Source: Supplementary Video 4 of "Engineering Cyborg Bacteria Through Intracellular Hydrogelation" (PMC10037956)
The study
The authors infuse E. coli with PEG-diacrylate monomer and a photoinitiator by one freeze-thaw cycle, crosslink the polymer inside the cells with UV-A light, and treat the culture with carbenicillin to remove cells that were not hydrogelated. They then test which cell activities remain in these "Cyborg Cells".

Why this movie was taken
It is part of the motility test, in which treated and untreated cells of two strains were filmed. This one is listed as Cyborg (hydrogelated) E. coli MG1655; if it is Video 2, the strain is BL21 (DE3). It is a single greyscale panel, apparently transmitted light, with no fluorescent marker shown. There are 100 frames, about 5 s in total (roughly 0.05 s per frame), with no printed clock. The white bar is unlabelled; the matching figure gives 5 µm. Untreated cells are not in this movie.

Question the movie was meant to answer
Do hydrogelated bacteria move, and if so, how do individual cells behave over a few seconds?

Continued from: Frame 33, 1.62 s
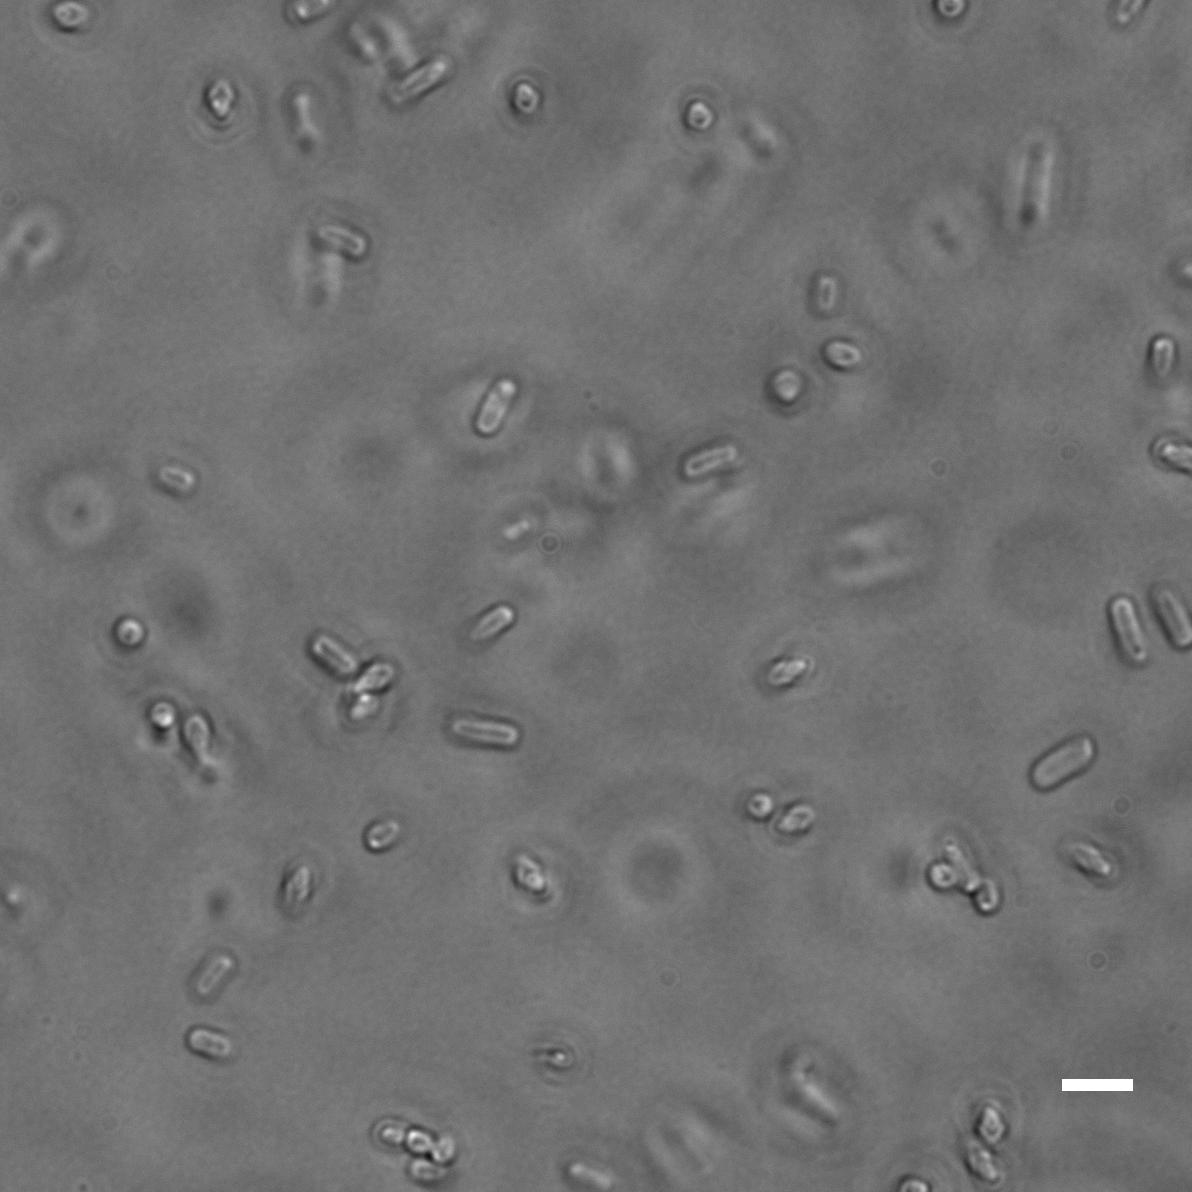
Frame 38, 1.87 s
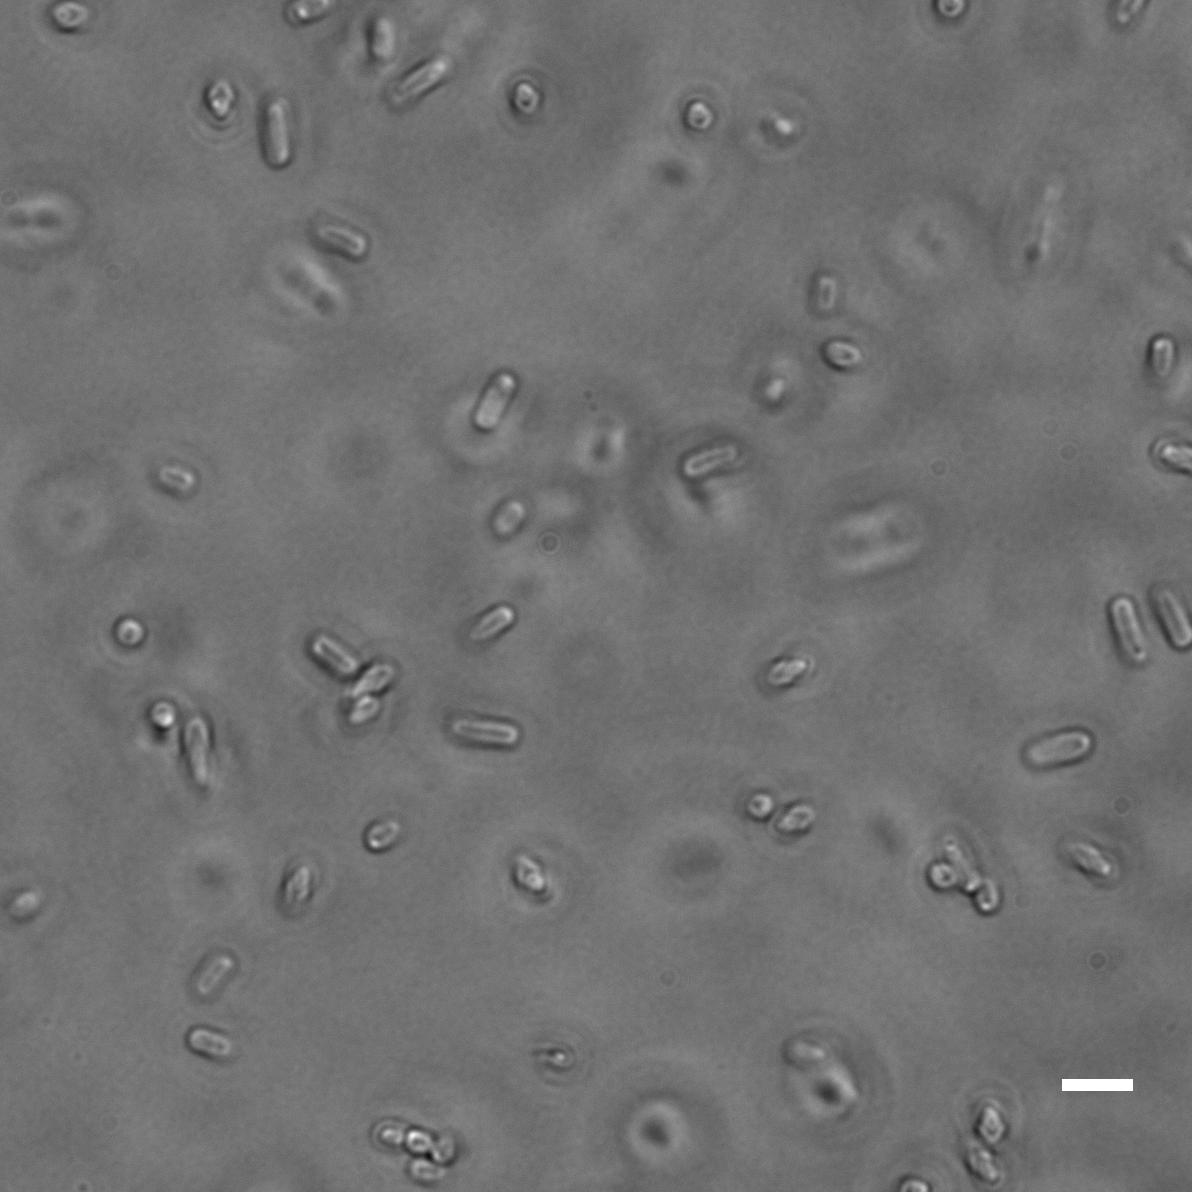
Some loose gelled cells are now clearly translating as well as turning, but none shows a convincing run. The rod near the top left comes into focus while drifting about 2 µm, mostly sideways to its long axis. Flagellar propulsion drives a rod roughly lengthwise, so this looks more like passive transport. The blurred rod at upper right is more ambiguous: it moves about 3.5 µm lengthwise, near 13 µm/s if timing is real, while leaning over and back. A slow, wobbling swimmer could do that, but a continued course is needed.

The short rod beside the small oval cell lays out from end-on by 1.72 s, then tips until compact and out of focus, shifting under 1 µm. The rod by the round cell at left returns to full length around its nearly fixed upper end, supporting attachment there.

Real-time diffusion predicts only about 0.4 µm in 0.25 s. Multiple larger drifts in different directions strengthen sped-up thermal motion, though activity or local flow remains possible.

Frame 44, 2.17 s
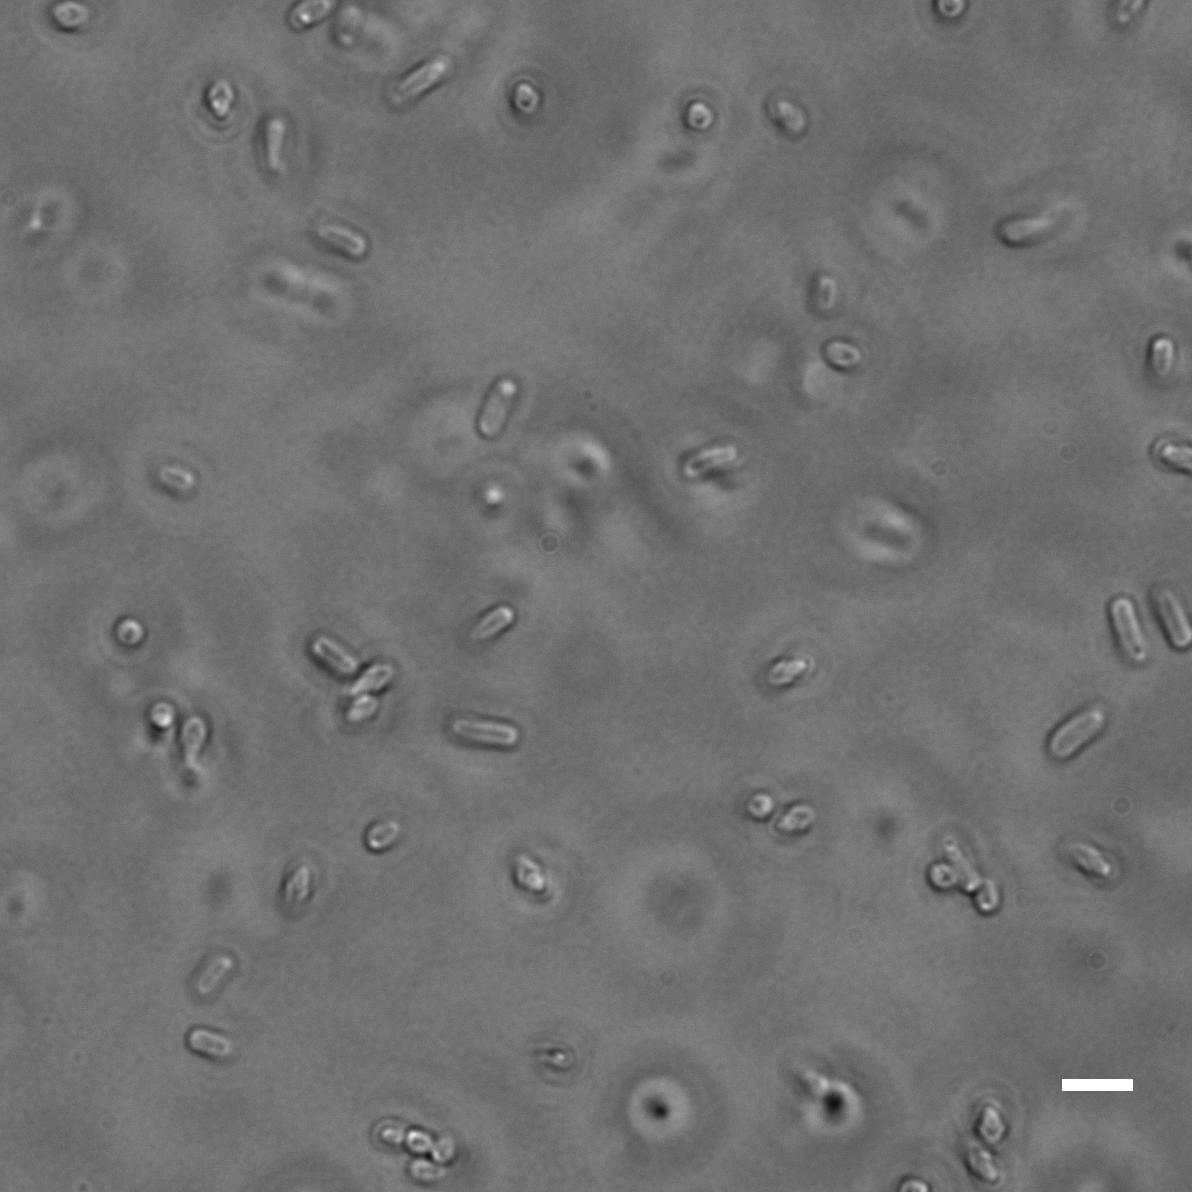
The loose gelled cells keep turning and tipping without converting that motion into runs, and the best swimming candidate now fails its test. The blurred rod at upper right, which had moved lengthwise at 1.87 s, does not continue on that course. It swings roughly 60° from near upright to almost crosswise while its centre stays within about 1 to 1.5 µm, so its earlier displacement now looks more like wobbling drift than propulsion.

The short rod near the small oval cell, local until now, fades out of focus and shows up again faintly about 2.5 µm away, close beside the oval cell, by 2.17 s; it is evidently free to diffuse in all three directions. The long rod at right steepens until about 2.07 s, then eases back slightly, shifting only 1 to 2 µm. A short mid-field rod turns flatter, then tips nearly end-on while drifting about 2 µm. The rod beside the round cell at left dips its lower end out of focus around a nearly fixed upper end, again consistent with attachment there.

Reversible, uncoordinated motion favours thermal tumbling, but the 60° turn is too fast for real-time diffusion of a long rod. Sped-up playback or weak flagellar torque could explain that. The adhered cells remain still, so their motors cannot be judged.

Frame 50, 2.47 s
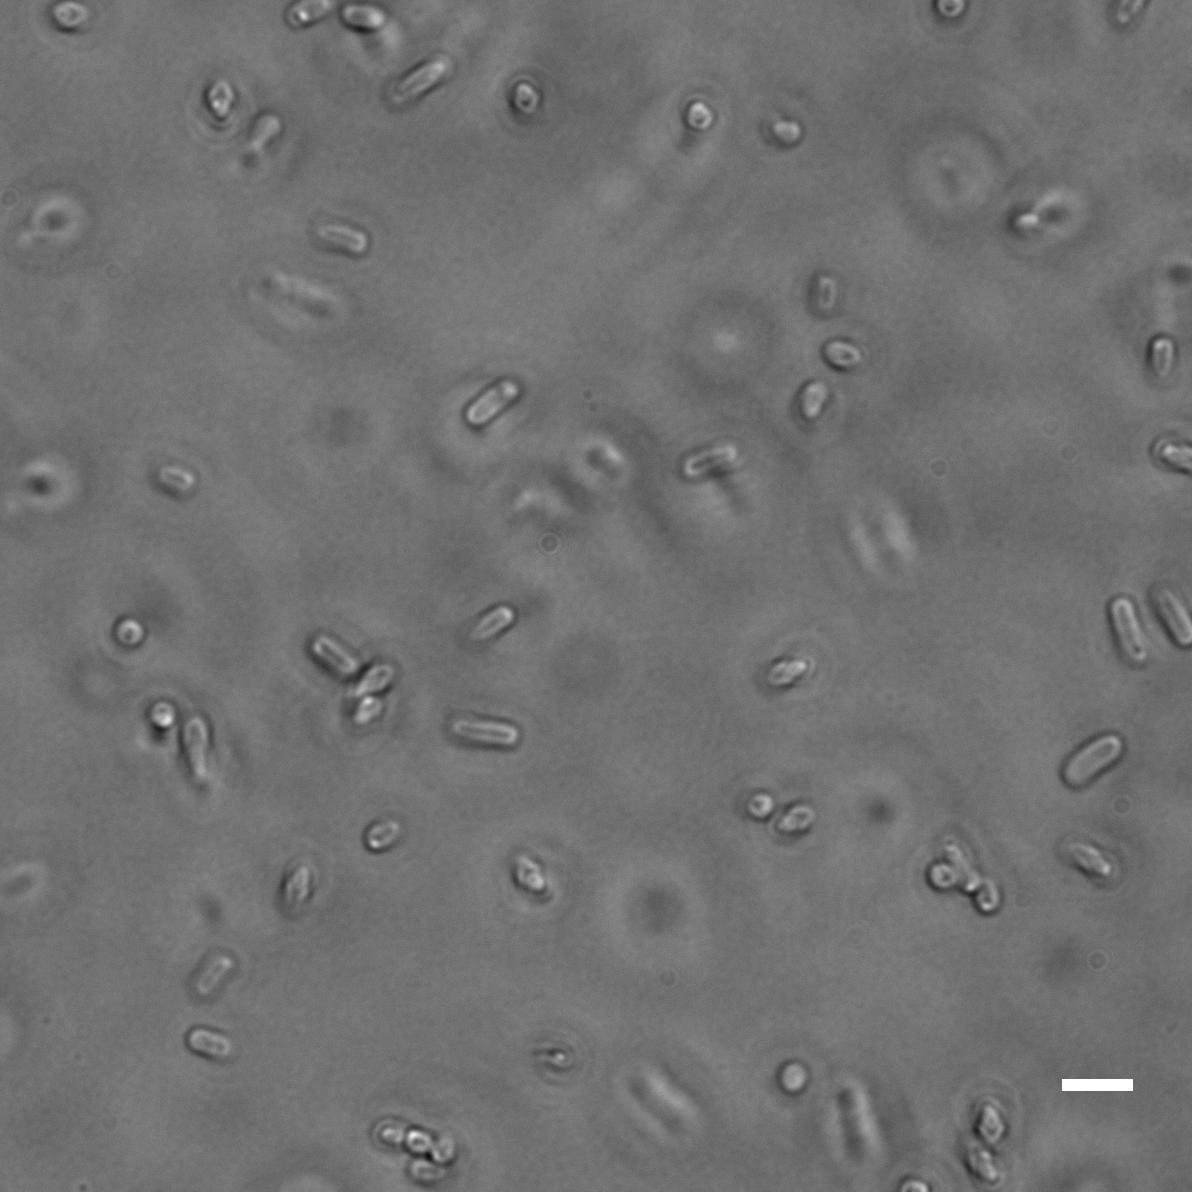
The loose gelled cells still turn and drift without running, and the clearest displacement has the wrong direction for swimming. The long rod at right shifts about 2 µm almost entirely sideways to its axis, steepening until 2.32 s and then flattening again. Flagella would push it roughly lengthwise, so passive transport fits better.

The blurred rod left of it turns about 70° from near crosswise to near upright, mostly in one sense after 2.22 s, while staying roughly in place. Motor torque could produce that, but so could a chance thermal excursion. Two deep cells near the lower edge lie down from end-on into rods. The mid-field rod flattens by about 30° around its nearly fixed upper end, suggesting a tether there.

The largest drift and turn each exceed real-time diffusion by roughly fivefold. Sped-up playback would inflate both alike, so thermal motion is now my leading reading, though picking the biggest movers exaggerates the excess. Stuck cells remain uninformative.

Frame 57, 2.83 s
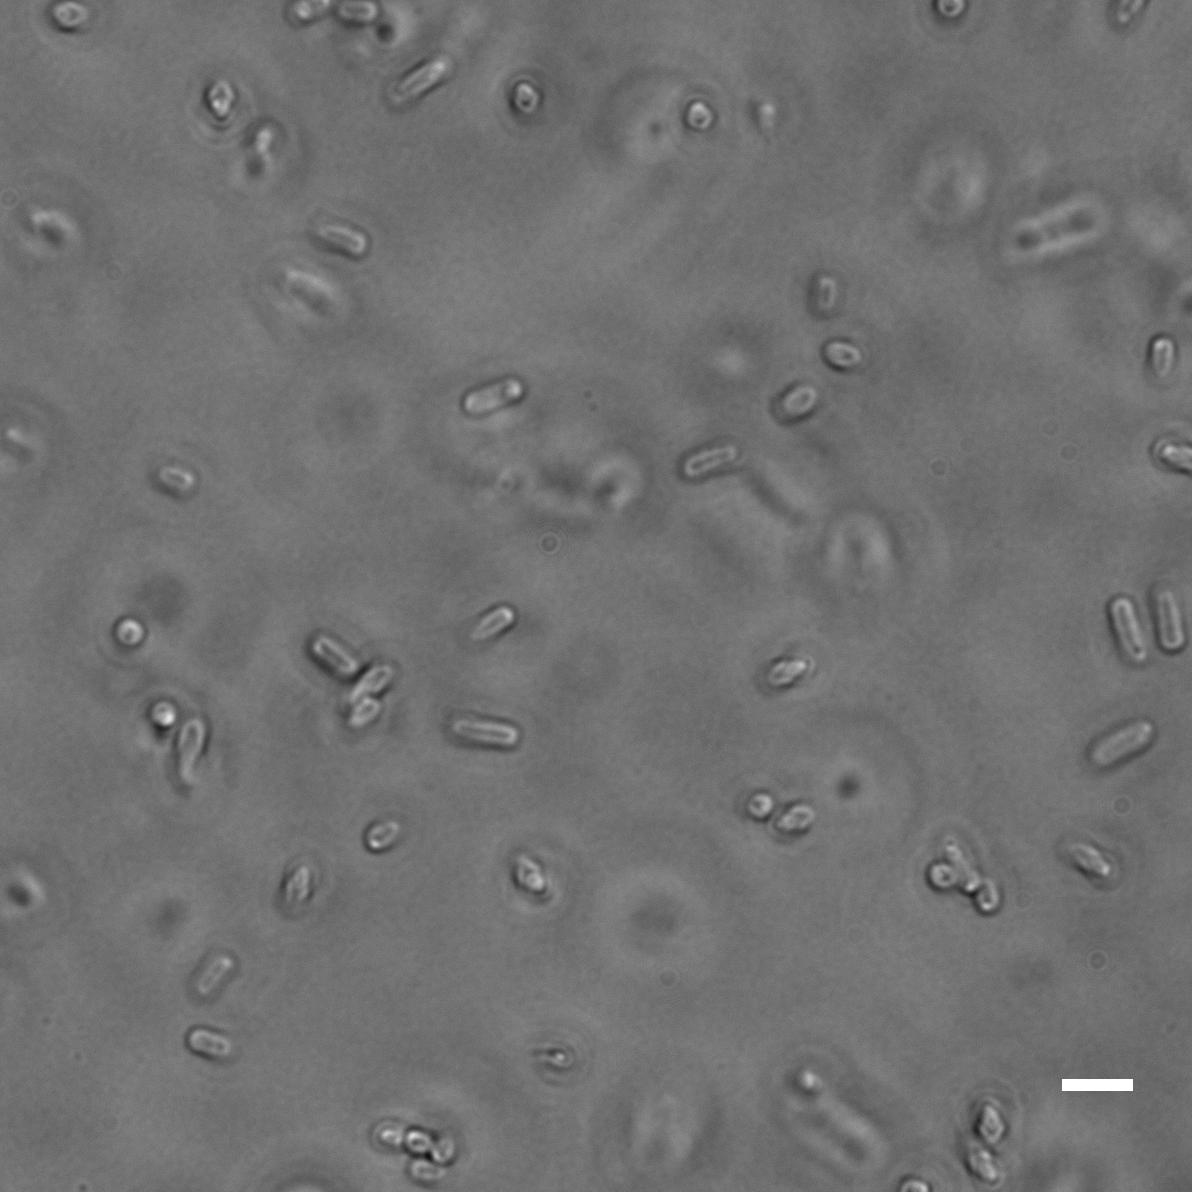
The loose gelled cells still tumble and drift, but one deep rod now gives a more persistent displacement. Partly hidden beneath the stuck rod right of centre, it moves slowly at first and then steadily out to one side after about 2.6 s. It covers roughly 3 to 4 µm, about 10 µm/s if timing is real, which reaches the low end of swimming speed. It travels about 45° off its own axis, however, which fits drift better than propulsion. A continued course would be needed to call it a run.

The large rod at right, which last moved sideways, now ends about 2 µm away roughly lengthwise, after flattening and steepening again. Drift that keeps no fixed relation to the cell axis favours passive motion. The upper-right rod lays out from steeply tilted to full length within about 1 µm, and the short rod by the oval cell passes through nearly end-on. The mid-field rod flattens further around its fixed upper end, strengthening the tether reading.

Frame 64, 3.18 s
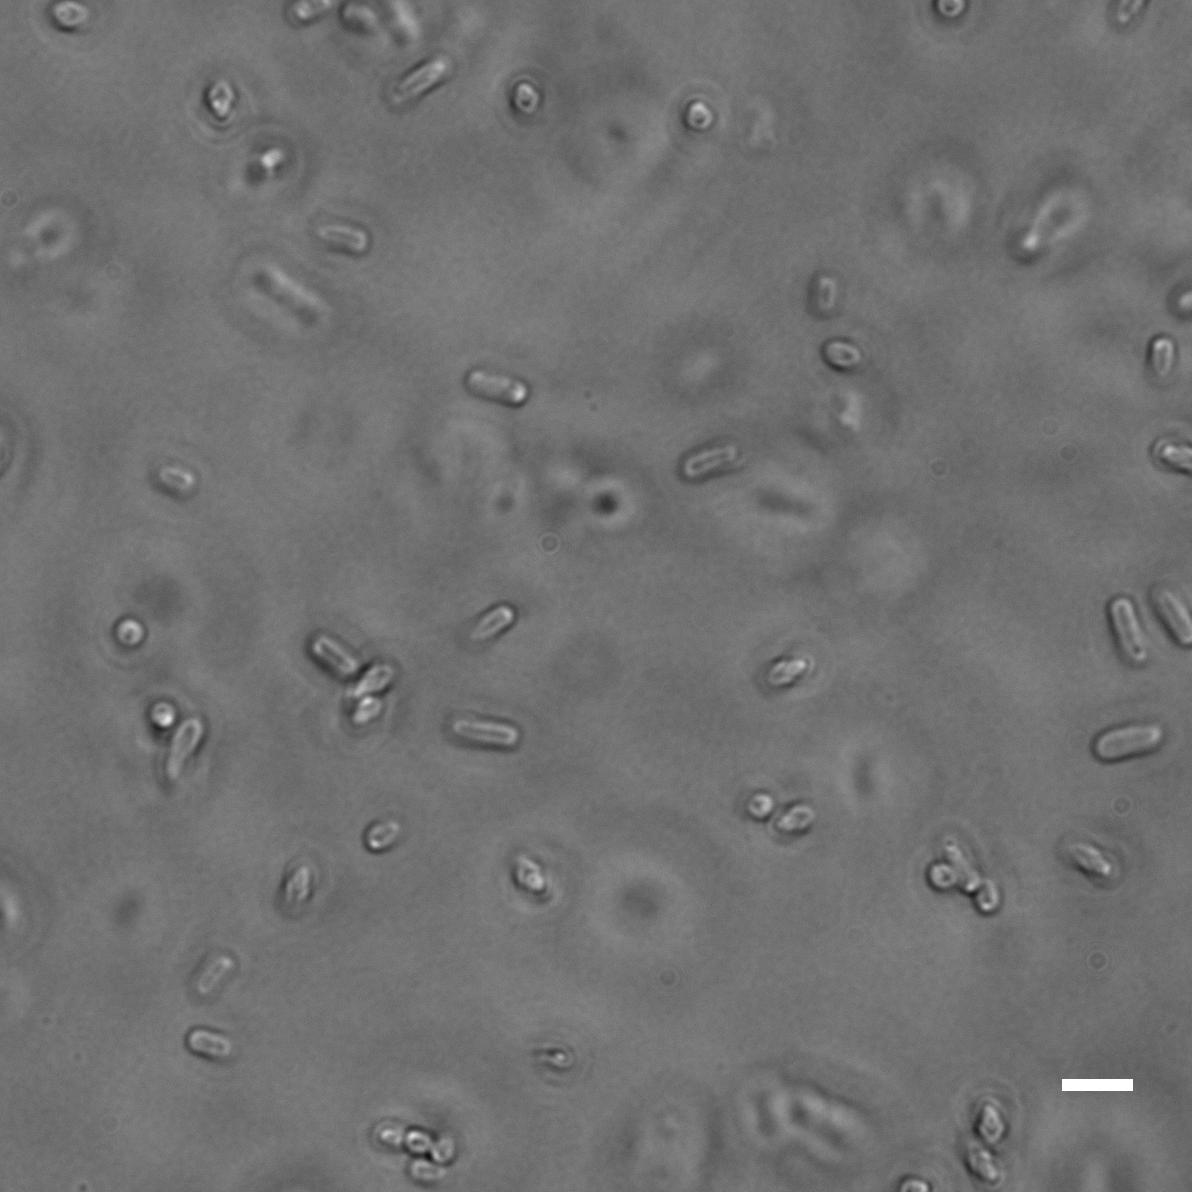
The gelled cells still rock and wander without making runs, and the deep rod beside the stuck cell fails the test set at 2.83 s. It stays within about 1 µm, turning flatter, steeper and flatter again, so its earlier displacement was probably drift.

The short rod below the small oval cell flattens and then stands upright. After about 2.93 s it moves roughly 3 µm sideways to its visible axis and blurs, a second excursion after the one near 2.1 s, as a free cell would make. Its path in depth is hidden, so brief propulsion cannot be fully excluded.

The mid-field rod first steepens, then reverses and swings about 50° by 3.18 s, passing through crosswise. Its dimmer end sweeps about 3 µm while the brighter end, the one it has pivoted on so far, shifts by little more than half a micron. The tether at that end therefore still holds, even though the turn has brought it from uppermost to slightly lower. The large rod at right also rocks back and forth by some 45° in place. These reversals fit thermal motion better than a steadily turning motor, although their speed still requires sped-up playback or some added torque.

